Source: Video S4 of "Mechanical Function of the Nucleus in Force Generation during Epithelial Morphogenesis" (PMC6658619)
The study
The authors culture Drosophila leg discs dissected at the white pupal stage and film single epithelial cells that have entered apoptosis. Earlier work had indicated that such cells exert a myosin-dependent force along their apico-basal axis; the authors ask which cell components are involved.

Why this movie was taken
To follow myosin and the nucleus together in one dying cell. This is the control (label in frame); a companion movie shows talin RNAi. Single panel, sagittal view, apical surface of the epithelium at the top, basal at the bottom. Red is Myosin II (sqh-TagRFPt knock-in), seen in the dying cell and its neighbours. Green is the nucleus of the dying cell only: all nuclei were stained with Hoechst, and a 3D mask built in Imaris from a cytoplasmic GFP caspase sensor (GC3Ai, not displayed) removed the others. Confocal z-stacks, taken every 20 to 30 s according to the methods; the printed clock, read as min:s, runs from 00:00 to 11:34. Scale not given.

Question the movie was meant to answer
How do the distribution of Myosin II and the position and shape of the nucleus change over time in a dying cell, and are the two related?

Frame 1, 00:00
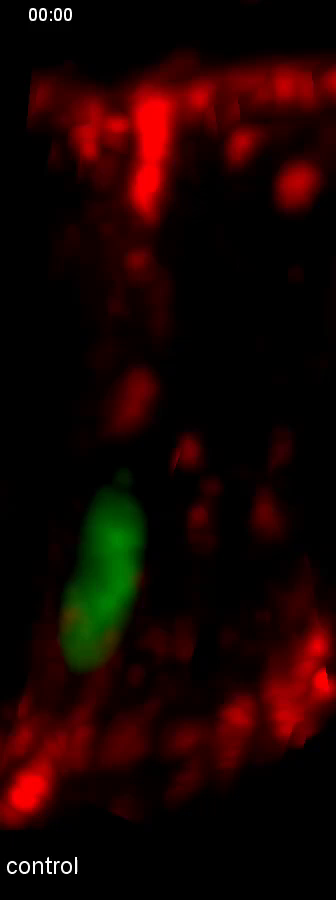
The leg disc epithelium is a single layer of tall, narrow cells. In such epithelia, adherens junctions and actomyosin link neighbours apically, while integrins, through talin, anchor the basal side to the extracellular matrix. Motor activity of Myosin II on actin generates tension. A dying cell can pull along its apico-basal axis only if its contractile material is anchored at both ends, and the experiment asks whether the nucleus takes part in that mechanical chain. In this tissue, nuclei of living cells accumulate apically, whereas apoptotic nuclei relocate to the basal half (PMC8508646).

The dying cell already appears polarised for such a pull. Myosin II forms a dense column that starts at the apical surface and ends about a fifth of the way down the epithelium, much stronger than the scattered patches nearby. Because myosin is not masked to this cell, I assign the column to it from its rough alignment with the nucleus. Two weaker patches lie between them, but no continuous myosin structure joins them.

The nucleus sits in the basal half, in one piece and elongated along the cell axis, with only a faint knob at its apical end, so it is not visibly fragmented although the caspase sensor marks the cell as apoptotic. Myosin also lines the apical and basal sides of the tissue; the apical layer already has a shallow dip beside the column. A single frame cannot show whether the column is contracting or bearing load.

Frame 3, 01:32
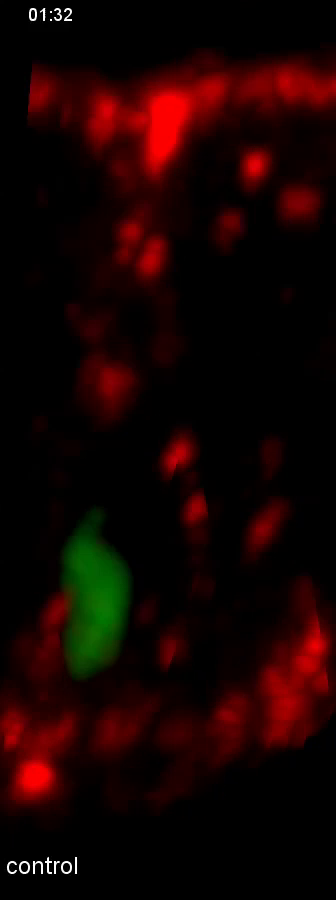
The dying cell is reorganising its apical myosin rather than extending it toward the nucleus. The dense column loses about a third of its length, mostly in the first 46 s, and becomes a wedge still attached at the apical surface. Separate myosin foci now lie below it. They may be pieces shed from the column's lower part or newly assembled clusters. The shortening could be contraction, partial disassembly or myosin leaving the viewed plane. The apical surface keeps only the shallow dip beside the column, so there is no sign yet of effective pulling.

Myosin also appears beside the nucleus: by 01:32 a patch lies against its flank in the lower half, with a fainter trail toward the basal layer. It could be basal or perinuclear actomyosin of the dying cell, or belong to a neighbour. It is not joined to the apical column, so a mechanical link is unproven.

The nucleus stays in the basal half and in one piece. Its apical end first rises slightly, then drops by about 7% of the epithelial height by 01:32, leaving a shorter body with a narrow apical tip; it is not being drawn toward the column. Its outline also shrinks by about a quarter over the interval, which is fast for a real nucleus, so a change in the sensor-based mask may contribute to the shape.

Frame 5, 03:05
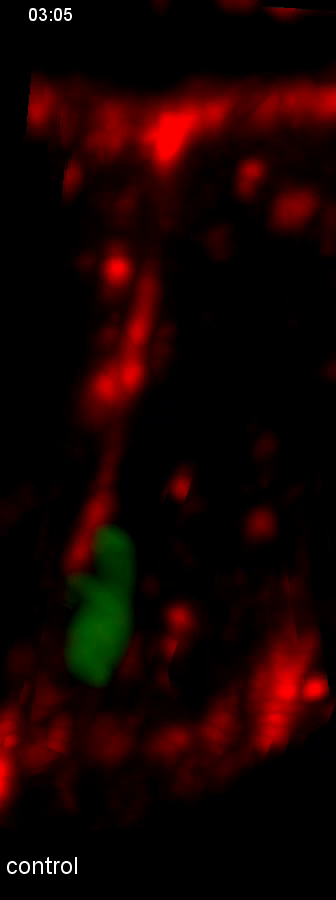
The dying cell is now building an apico-basal myosin array that reaches its nucleus. By 02:18 the apical wedge sends a narrow tail down to the myosin foci; by 03:05 the tail has gone, and a strand runs from the upper third of the epithelium through the former foci to the nucleus. The strand's nuclear end has another origin: the myosin on the nuclear flank moves apically by about 7% of the epithelial height in each 46 s step and lies at the apical shoulder by 03:05. The array therefore seems to join from both ends, as actomyosin flow or local assembly on an existing actin structure would allow; these frames cannot separate the two.

The nucleus shows a notch on the side where this myosin lies, leaving a rounded apical lobe and a small point at the strand's lower end. Local pulling or indentation would fit. However, the Hoechst signal also becomes dimmer and its outline smaller, so the mask may be cutting into the nucleus, and the notch is weak evidence for force. The basal end does not move apically.

The apical surface sinks by about 2-3% of the epithelial height while the basal layer hardly moves. Neighbours share most of this, with only a very shallow extra depression at the wedge, so it is not a clear pit.

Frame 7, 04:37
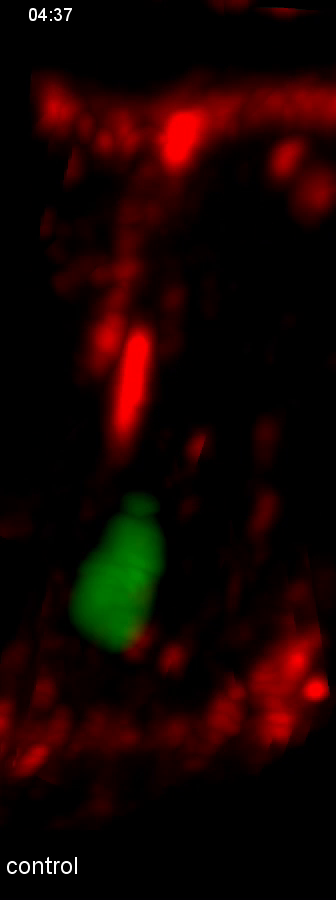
The dying cell condenses its patchy myosin strand into a dense cable, while the basal end of its nucleus begins to move apically. By 03:51 the mid-height foci align into a thicker, brighter strand ending almost at the nucleus; by 04:37 they form one compact rod. Shortening with rising density suggests actomyosin contraction, although continued myosin recruitment probably contributes.

The basal end of the nucleus rises by about 5% of the epithelial height, mostly in the first 46 s, while the basal myosin layer stays roughly in place. In that same step the side notch disappears, the outline grows by about 70%, the Hoechst signal brightens and a small apical knob appears, facing the cable. A nucleus is unlikely to enlarge so abruptly, so the mask has probably recovered parts it had excluded; the fuller body and the apparent gain at the apical end should not be read as movement. The basal rise is the safer sign, and could reflect traction or pushing from below.

By 04:37 a narrow gap separates rod and nucleus, so any remaining link would need weaker myosin or another component, perhaps actin. Faint myosin now reconnects the rod's upper surroundings with the apical wedge. The apical surface over the wedge dips very slightly at 03:51 and partly recovers by 04:37, without forming a clear pit.

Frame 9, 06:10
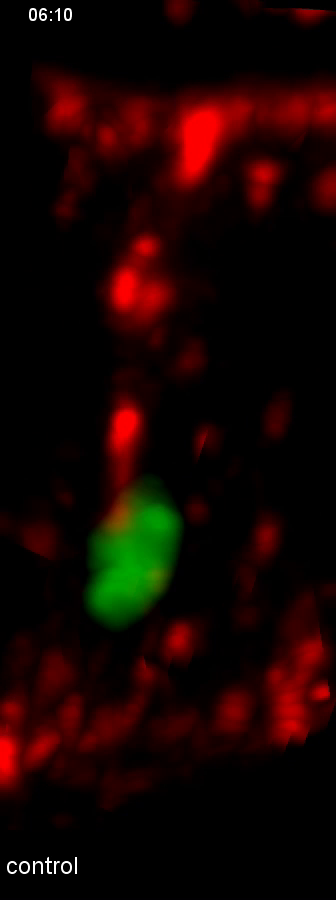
The dying cell restores the myosin contact with its nucleus, but its apico-basal array is splitting into two condensations. The dense rod shortens to well under half its length, almost entirely from its apical end. Meanwhile a thin tail bridges the earlier gap and by 05:24 reaches the nuclear shoulder. Above it, foci brighten and shift apically as the apical wedge lengthens toward them. Actomyosin is probably gathering around separate attachment points, though local turnover could look the same. The widening faint stretch at mid-height means that a continuous load-bearing cable is not established; weaker myosin or unlabelled actin might span it.

The nucleus rises slightly further, mainly before 05:24, then shortens as its basal end keeps rising and its apical end settles back. Traction through the tail fits the first step, but pushing from below remains possible. The apical knob merges into the body, which weakens the budding idea. The Hoechst signal brightens by about a quarter without a clear change in texture, so chromatin condensation cannot be inferred; depth, dye uptake or the mask could raise the signal. The nucleus stays in one piece. The apical surface shows no clear pit.

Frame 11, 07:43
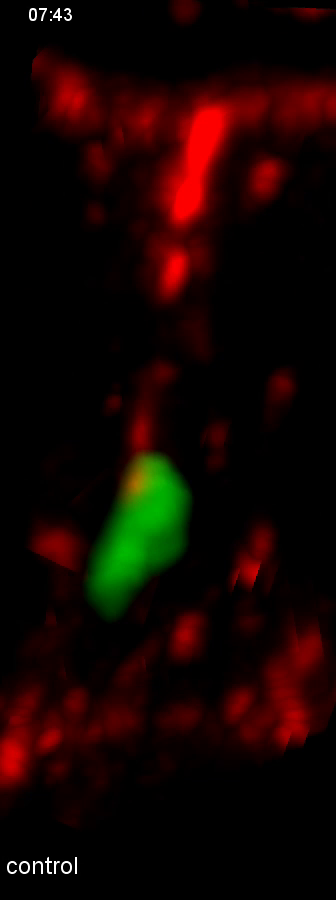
The dying cell is gathering its dense myosin at the apical end while its nucleus stretches toward it. By 06:56 the upper foci have moved up to join the wedge, the rod above the nucleus is gone, and a compact focus of similar size sits midway between column and nucleus. By 07:43 the wedge and upper foci form a solid apical column about a fifth of the epithelial height, with one bright focus just below. The order and sizes suggest that the rod itself was carried apically, by up to about 14% of the epithelial height in 46 s, rather than dissolving in place. Contraction toward an apical anchor would explain this, but the foci are matched only between frames 46 s apart, so basal disassembly with new apical recruitment remains possible. A faint strand stays on the nuclear shoulder.

The nucleus extends a thin apical point by 06:56 while its basal end stays put, as expected from local traction. By 07:43 the thin point is no longer distinct but the body has reached almost the same level, and the basal end has risen slightly. The nucleus ends tapered and longer, with its apical end about 5% of the epithelial height above its 06:10 position and its basal end only about 2% higher. Squeezing by neighbours remains possible. The link is still patchy, and the apical surface shows no clear pit.

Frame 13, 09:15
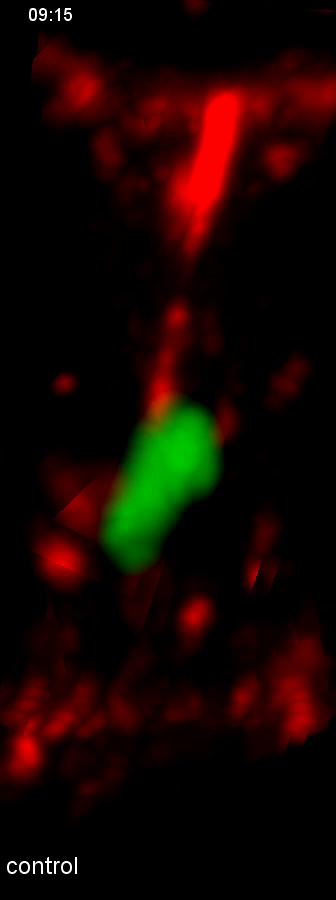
The dying cell now moves its whole nucleus apically, in the clearest such shift so far. Both ends of the nucleus rise by very roughly 7-8% of the epithelial height, fairly steadily, while the apical and basal myosin layers hardly move. A faint apical tip leads at 08:29 and is absorbed by 09:15. Because the nucleus keeps nearly the same length, this is mainly displacement rather than stretching.

Myosin reorganises on both sides of the remaining gap. By 08:29 the apical column has fused with the focus below it, spanning about a quarter of the height, and by 09:15 its lower end thins. The strand on the nuclear shoulder brightens and rises with the nucleus, keeping contact, which favours physical attachment and traction. Nucleus and strand approach the column, as contraction would predict, but the stretch between remains almost myosin-free, so any force there probably passes through sparse myosin or unlabelled actin. Squeezing from below remains possible, and the apical surface still shows no clear pit.

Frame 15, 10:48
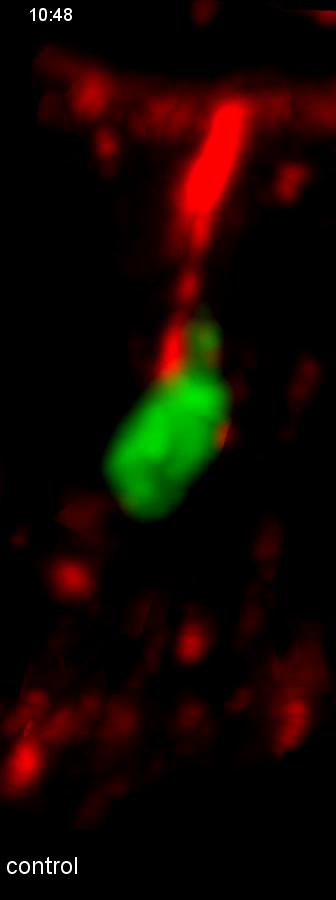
The dying cell now links its nucleus to the apical column by a nearly continuous chain of myosin, while pulling or pushing the nucleus further apically. By 10:01 the focus in the gap has risen toward the column, and by 10:48 column tail, focus and nuclear strand lie end to end with only thin interruptions. This weakens my reliance on unlabelled actin to span the stretch, though contact alone does not prove tension.

The basal end of the nucleus rises by roughly 10% of the epithelial height relative to the basal myosin, faster after 10:01, and the body shortens and rounds. At 10:01 the nuclear edge is notched where the strand inserts; by 10:48 a faint lobe extends apically alongside the strand. Traction on the nuclear surface would explain this, but early budding, squeezing or a mask change could also produce the lobe.

The column's apical end shifts slightly basally, but so does neighbouring tissue, so this is not evidence of a local apical pit.

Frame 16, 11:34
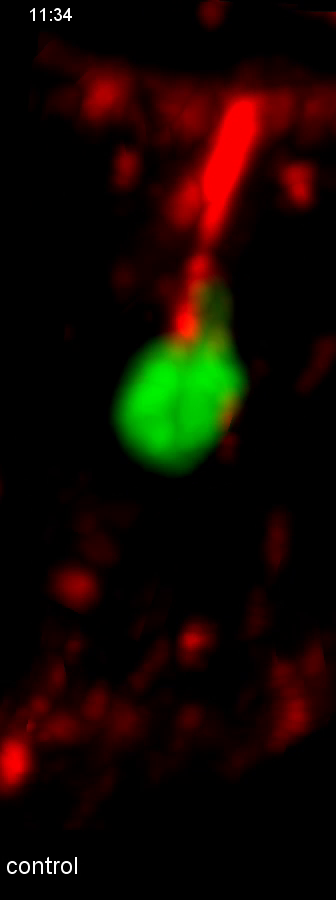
The dying cell brings its nucleus closer to the apical myosin column. The nuclear basal end rises by roughly 7% of the epithelial height and its apical shoulder by about 5%, while the basal myosin stays roughly in place, so the nucleus both moves and rounds up. The distance between dense column and nuclear body falls by about a fifth, leaving a stretch of about 15% of the epithelial height bridged by myosin. The chain from the apical surface to the nucleus shortens by about a tenth. The dense column itself keeps its length and becomes only slightly slimmer, so the loss is in the lower stretch, where focus and nuclear strand merge. Contraction there is likely, though myosin turnover could contribute.

The strand ends in an apical nuclear dent, from which a dimmer groove crosses the Hoechst signal. The faint lobe rises with the body without detaching, so fragmentation is not evident. Local traction would explain this, but squeezing or early budding remains possible.

The nucleus ends near mid-height, in contact with apically connected myosin. Their repeated joint changes support a relationship; proving force transmission needs perturbation. No clear apical pit forms.

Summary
A dying leg disc cell builds an apico-basal Myosin II array between its apical surface and its nucleus, remodels it repeatedly, and ends with the nucleus raised toward the apical myosin. At 00:00 a dense column hangs from the apical surface and the elongated nucleus lies in the basal half, with only weak patches between. By 03:05 a patchy strand reaches the nucleus, joining mid-height foci to myosin that climbed along the nuclear flank. The strand condenses into a rod by 04:37, then the array splits, with a tail on the nuclear shoulder by 06:10. By 07:43 dense myosin has gathered apically, probably including the rod, and by 09:15 the whole nucleus is rising with the shoulder strand still attached. By 11:34 a nearly continuous chain joins column and nucleus, about 15% of the epithelial height apart. The nuclear basal end has risen by roughly 30% of that height, more than half of it after 07:43, and the nucleus is rounder but not visibly fragmented. Contraction probably drives the approach, although myosin turnover and squeezing by neighbours could contribute.

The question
The movie answers the descriptive part clearly and the relationship partly. Myosin changes from a short apical column (00:00) to a patchy strand touching the nucleus (03:05), then separate condensations (06:10), and finally an apical column chained to the nucleus (11:34). The nucleus goes from elongated and basal, through tapered shapes, to rounded near mid-height. The two are related in place and time: myosin contact precedes the main rise, and the strand stays on the nucleus as both move (09:15 to 11:34). The notch at 03:05 is weaker evidence, because the masked outline is then small and dim and regains about 70% in the next 46 s. This supports traction without proving it. One cell, unmasked myosin and no perturbation leave cause and direction of force open. The apical surface sinks slightly around 03:05 to 03:51, mostly together with its neighbours, and no clear pit forms. Elsewhere, cutting such cables made the apical surface and the nucleus recoil apart (PMC8508646), which makes the traction reading likely here.

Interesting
1. The myosin strand meets the nucleus off-centre, on one shoulder from 05:24 and at an apical dent and groove at 11:34. Contact is fairly certain and attachment likely, but its molecules are a guess. The nesprin Klarsicht is needed for the earlier basal relocation of the nucleus, while the actin-binding nesprin Msp-300 was not reported around nuclei in the leg (PMC8508646). Test: image other nuclear-envelope linkers with actin, and deplete them after relocation.

2. The nucleus rises without visible myosin building up beneath it, while the basal myosin stays in place. In this tissue an F-actin network tied to basal adhesions stabilises the apoptotic nucleus (PMC8508646), so basal anchorage may be yielding; neighbours squeezing it up is an alternative. In the companion talin RNAi movie the nucleus rises by roughly a quarter of the epithelial height in about 4 min, faster than here overall, which fits weaker anchorage, but it is one cell and the start points are not aligned. The rise is certain, the cause is not. Test: image actin, talin and membrane below the nucleus, and ablate there before and during the rise.

3. The nucleus rounds, its Hoechst signal nearly doubles and its outline ends over half larger. Apoptotic nuclei would be expected to shrink rather than swell, and the signal also doubles in the talin RNAi movie, so a shallower position, dye uptake or a mask growing with the caspase sensor may explain much of it. Chromatin or lamina changes remain possible; confidence is low. Test: measure unmasked nuclear volume with tagged histone and lamin, with myosin activity inhibited or not.

